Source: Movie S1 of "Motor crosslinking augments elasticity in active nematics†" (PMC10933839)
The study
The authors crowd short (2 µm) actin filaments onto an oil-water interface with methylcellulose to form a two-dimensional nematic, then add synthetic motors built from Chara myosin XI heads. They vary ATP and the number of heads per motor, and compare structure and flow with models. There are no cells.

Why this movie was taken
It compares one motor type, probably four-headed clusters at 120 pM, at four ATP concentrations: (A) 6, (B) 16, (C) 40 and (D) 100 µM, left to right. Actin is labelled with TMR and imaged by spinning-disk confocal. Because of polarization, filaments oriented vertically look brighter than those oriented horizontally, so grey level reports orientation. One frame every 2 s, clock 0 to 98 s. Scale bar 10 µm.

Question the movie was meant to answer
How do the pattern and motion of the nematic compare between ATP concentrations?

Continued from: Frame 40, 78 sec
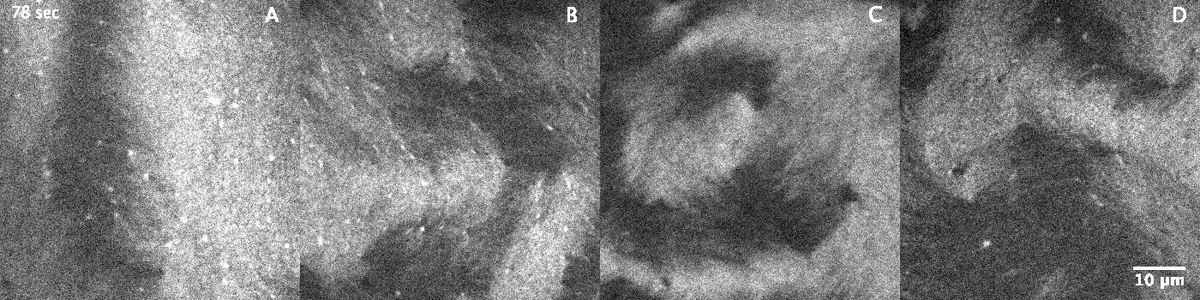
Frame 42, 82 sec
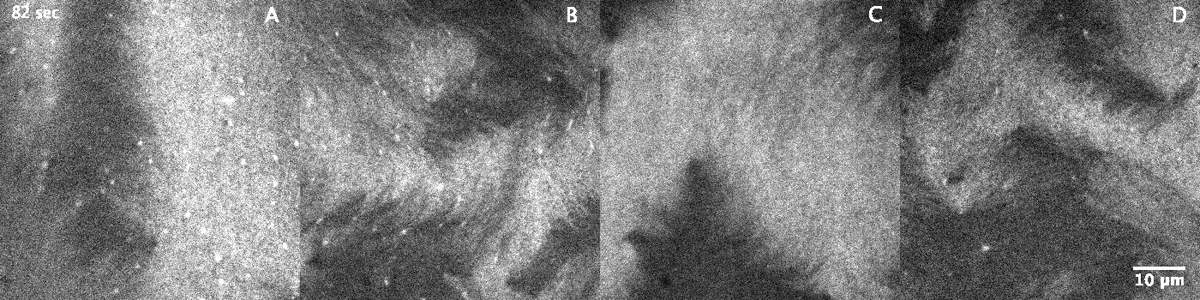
The 40 µM nematic erases its swirl in one sampling interval. By 80 s the steep lobe is gone, replaced by a column of flatter filaments between steeper flanks; by 82 s steep alignment fills most of the layer, and the column's tip has withdrawn about 23 µm in 2 s. Filament rotation probably adds to inflow, and earlier recoveries suggest this is a pause before another bend. The blunt tip's short life fits a passing defect, without proving it.

At 16 µM steep filaments bridge the flatter channel between two steep domains, while another flatter wedge cuts about 11 µm into the lower one. A punctum above rises at 2.3 µm/s while one below moves sideways at about 0.9 µm/s, so uneven flow accompanies the reconnection.

At 6 µM the flatter notch sharpens and rises about 1.5 µm/s, now outrunning nearby puncta at 0.5-0.8 µm/s: local bending probably joins slow shear, so weak drive is not absent. At 100 µM the steep lobe extends only about 0.7 µm/s and the flatter notch beside it nearly stalls.

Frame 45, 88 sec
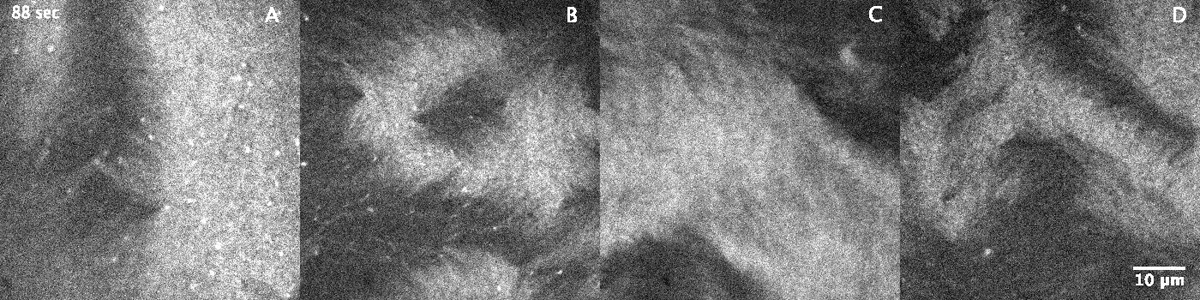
The 40 µM nematic is already leaving its latest steep alignment, so that recovery was another pause. By 84 s flatter filaments spread up one flank and an isolated pocket appears above. By 86 s filaments tilt around the pocket while a flatter domain invades the upper corner. At 88 s steep alignment has refilled the centre, leaving a flatter arch below and a small steep remnant stranded above. Continued sliding probably relocates the bend.

At 16 µM steep filaments curl around a flatter wedge, nearly closing it into a pocket, while flatter ones sever the neck to the lower steep patch by 88 s. The wedge tip shifts only about 1 µm/s, so closure probably involves filament rotation across its open side.

At 6 µM the notch rises about 1.2 µm/s, outpacing edge puncta at about 0.75: bending persists beyond shear. At 100 µM the flatter notch stalls, yet the steep lobe extends near 0.9 µm/s and a flatter tip advances about 1.4 µm/s, splitting two steep regions.

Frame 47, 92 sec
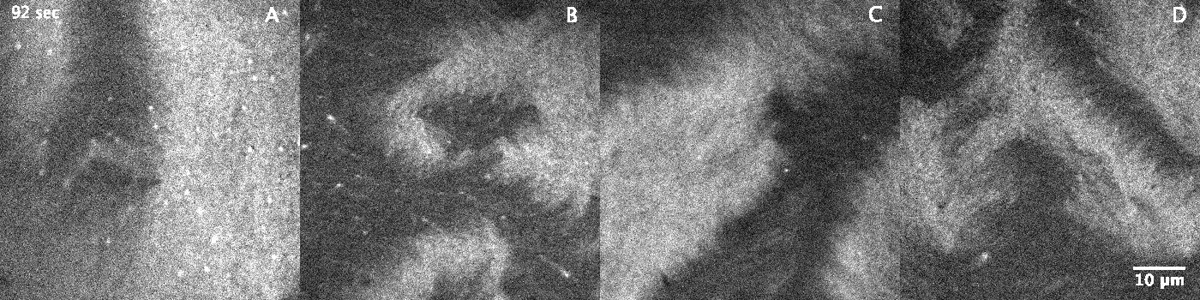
The 40 µM nematic cuts its refilled steep alignment in two, so this recovery also proved a pause. By 90 s a flatter wedge drives in from the upper flank while filaments flatten below, leaving a narrow steep arm. By 92 s that arm is severed and a flatter diagonal channel separates two steep domains, though steep filaments refill much of the former lower arch. One punctum is seen at 90 s, but two lie at similar distances from it at 92 s, so no flow speed can be read here. Motor-driven sliding probably both carries and bends the layer, in unknown proportion.

At 16 µM steep filaments finish closing the pocket, but by 92 s its lower wall has nearly broken: closure is short-lived. The outer flank retreats at about 1.7 µm/s, similar to a nearby punctum, while the lower patch arches around a flatter core.

At 6 µM the notch still rises at about 1.3 µm/s, outrunning edge puncta at 0.6-0.7. At 100 µM the flatter notch barely moves as the steep lobe extends at about 0.6 µm/s.

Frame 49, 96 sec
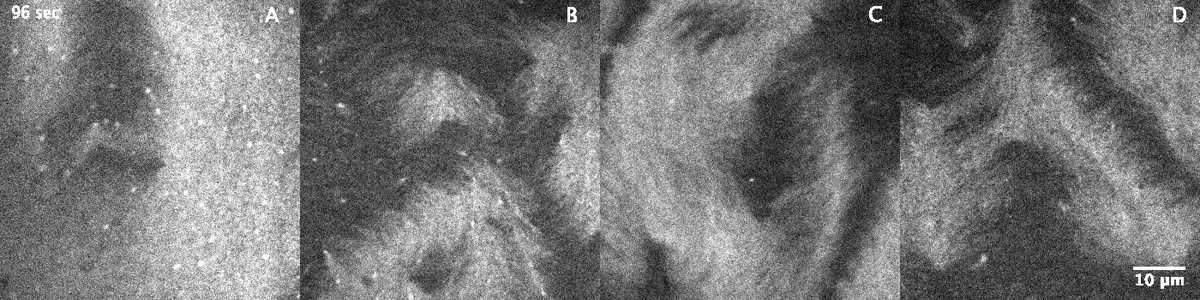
The 40 µM nematic reverses its split, as steep alignment spreads around the flatter channel. By 94 s filaments within the channel turn steeper while it narrows beside the main domain; by 96 s steep filaments close its lower end, leaving a tapered flatter pocket still open above. A punctum at the pocket's edge moves about 2.7 µm/s, then only 0.9, so transport contributes, but rotation probably did much of the closing.

At 16 µM the upper arch breaks by 94 s, stranding a steep remnant that broadens into a cap. The lower patch rises near 2 µm/s and encloses its flatter core while puncta along its side sink about 1.5 µm/s. These opposed motions suggest uneven flow plus rotation.

At 6 µM the notch rises about 0.8 µm/s, now close to the edge puncta, so transport alone could carry it. At 100 µM the flatter notch and the punctum stay nearly put; the steep lobe extends about 3 µm, mostly before 94 s.

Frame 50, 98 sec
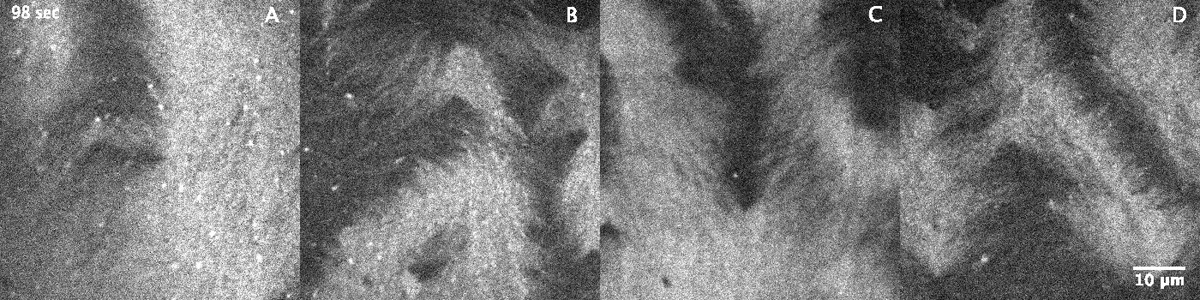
The 40 µM nematic ends as it ran, healing one bend while another opens. Steep filaments sweep across the lower layer and break its diagonal channel, but flatter ones spread over the top of the main domain, turning the tapered pocket into a long downward-pointing wedge. The wedge tip and the punctum just above it both shift about 3 µm, near 1.7 µm/s, so transport can account for the tip, while the broader switches probably need rotation too.

At 16 µM the stranded cap rejoins the lower steep domain along one flank, as filaments bridge the flatter gap; the enclosed core persists. At 6 µM the notch and edge puncta rise together at about 0.5 µm/s. At 100 µM the flatter notch and the punctum hold nearly still while the steep lobe edges forward by about 1.5 µm.

Over 98 s, pattern turnover therefore peaks at 40 µM, then 16 µM, with slow change at both extremes and the slowest at 6 µM. Rigor-bound crosslinking at low ATP and weakened bridging at high ATP would explain this, but single fields cannot prove it.

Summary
Clusters of probably four myosin XI heads slide short actin filaments in a crowded nematic layer. Sliding probably bends aligned filaments while elasticity and crosslinking resist, so ATP may tune both drive and grip.

At 40 µM ATP, filaments rearranged every 2-6 s: columns at 34 s, a flatter channel at 56 s, a swirl-like lobe at 78 s and a wedge at 98 s. Each return to steep alignment (70, 82, 88 s) was soon bent again. At 16 µM, puncta often moved 1-2 µm/s while domains opened, split and rejoined over several seconds.

At 100 µM, boundaries moved up to about 1 µm/s from the start, while the one clear punctum moved little. The fan had flattened by 34 s, and a pocket pinched off by 60-62 s but rejoined the flatter domain by about 70 s. At 6 µM, one broad domain persisted in slow shear, its edge swinging from diagonal to nearly vertical, before a notch came into view at the lower margin by 72-74 s and rose.

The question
The movie answers partly. Motion and pattern turnover do not rise steadily with ATP. Patterns 10 s apart share almost nothing at 40 µM (correlation about 0), little at 16 µM (0.3), much at 100 µM (0.7) and nearly everything at 6 µM (0.9). Orientation varies gradually across a broad domain at 6 µM but has sharper boundaries and smaller features at 16-100 µM, so 100 µM pairs a distorted pattern with slow change. The companion four-panel movie, by file order the three-headed motors, also changes fastest at 16-40 µM and more slowly at 6 and 100 µM.

Rigor crosslinking at low ATP and weak bridging at high ATP fit; in microtubule gels, motors between steps do act as crosslinkers (PMC9617906). This movie shows neither directly. It has one field per condition, few tracers at 40 and 100 µM and unresolved defect charges, and its identity as Movie S1 rests on file order.

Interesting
1. Orientation fronts outran puncta at 16 µM (about 15 µm in 2 s at 42-44 s, against 1 µm/s). Filaments may rotate in place, or defects may move through them. Moderately sure, since brightness cannot distinguish left from right tilts and puncta may lag the layer. Test: faster multi-angle polarization imaging with sparse labelled filaments.

2. The 6 µM layer showed a clear notch only late. From 78 to 92 s its tip rose at about 1.1-1.5 µm/s, faster than edge puncta at 0.5-0.8, so more than transport was involved. Strong crosslinking might slow bending rather than prevent it; but the notch entered at the field's margin, so it may have formed elsewhere, or be a gap. Low confidence. Test: longer recordings of several wide fields, with added passive crosslinker at higher ATP.

3. At 6 µM ATP the layer in the companion movie, probably driven by three heads per motor, rearranges faster than this one (successive-frame correlation 0.79 against 0.98). A fourth head may add grip more than drive when ATP is scarce. Low confidence, with one field each and differing aggregates: there puncta are most numerous at 100 µM, so low ATP alone does not explain them. Test: replicate fields at 6 µM for each head number, with passive crosslinker added to the three-headed motors.

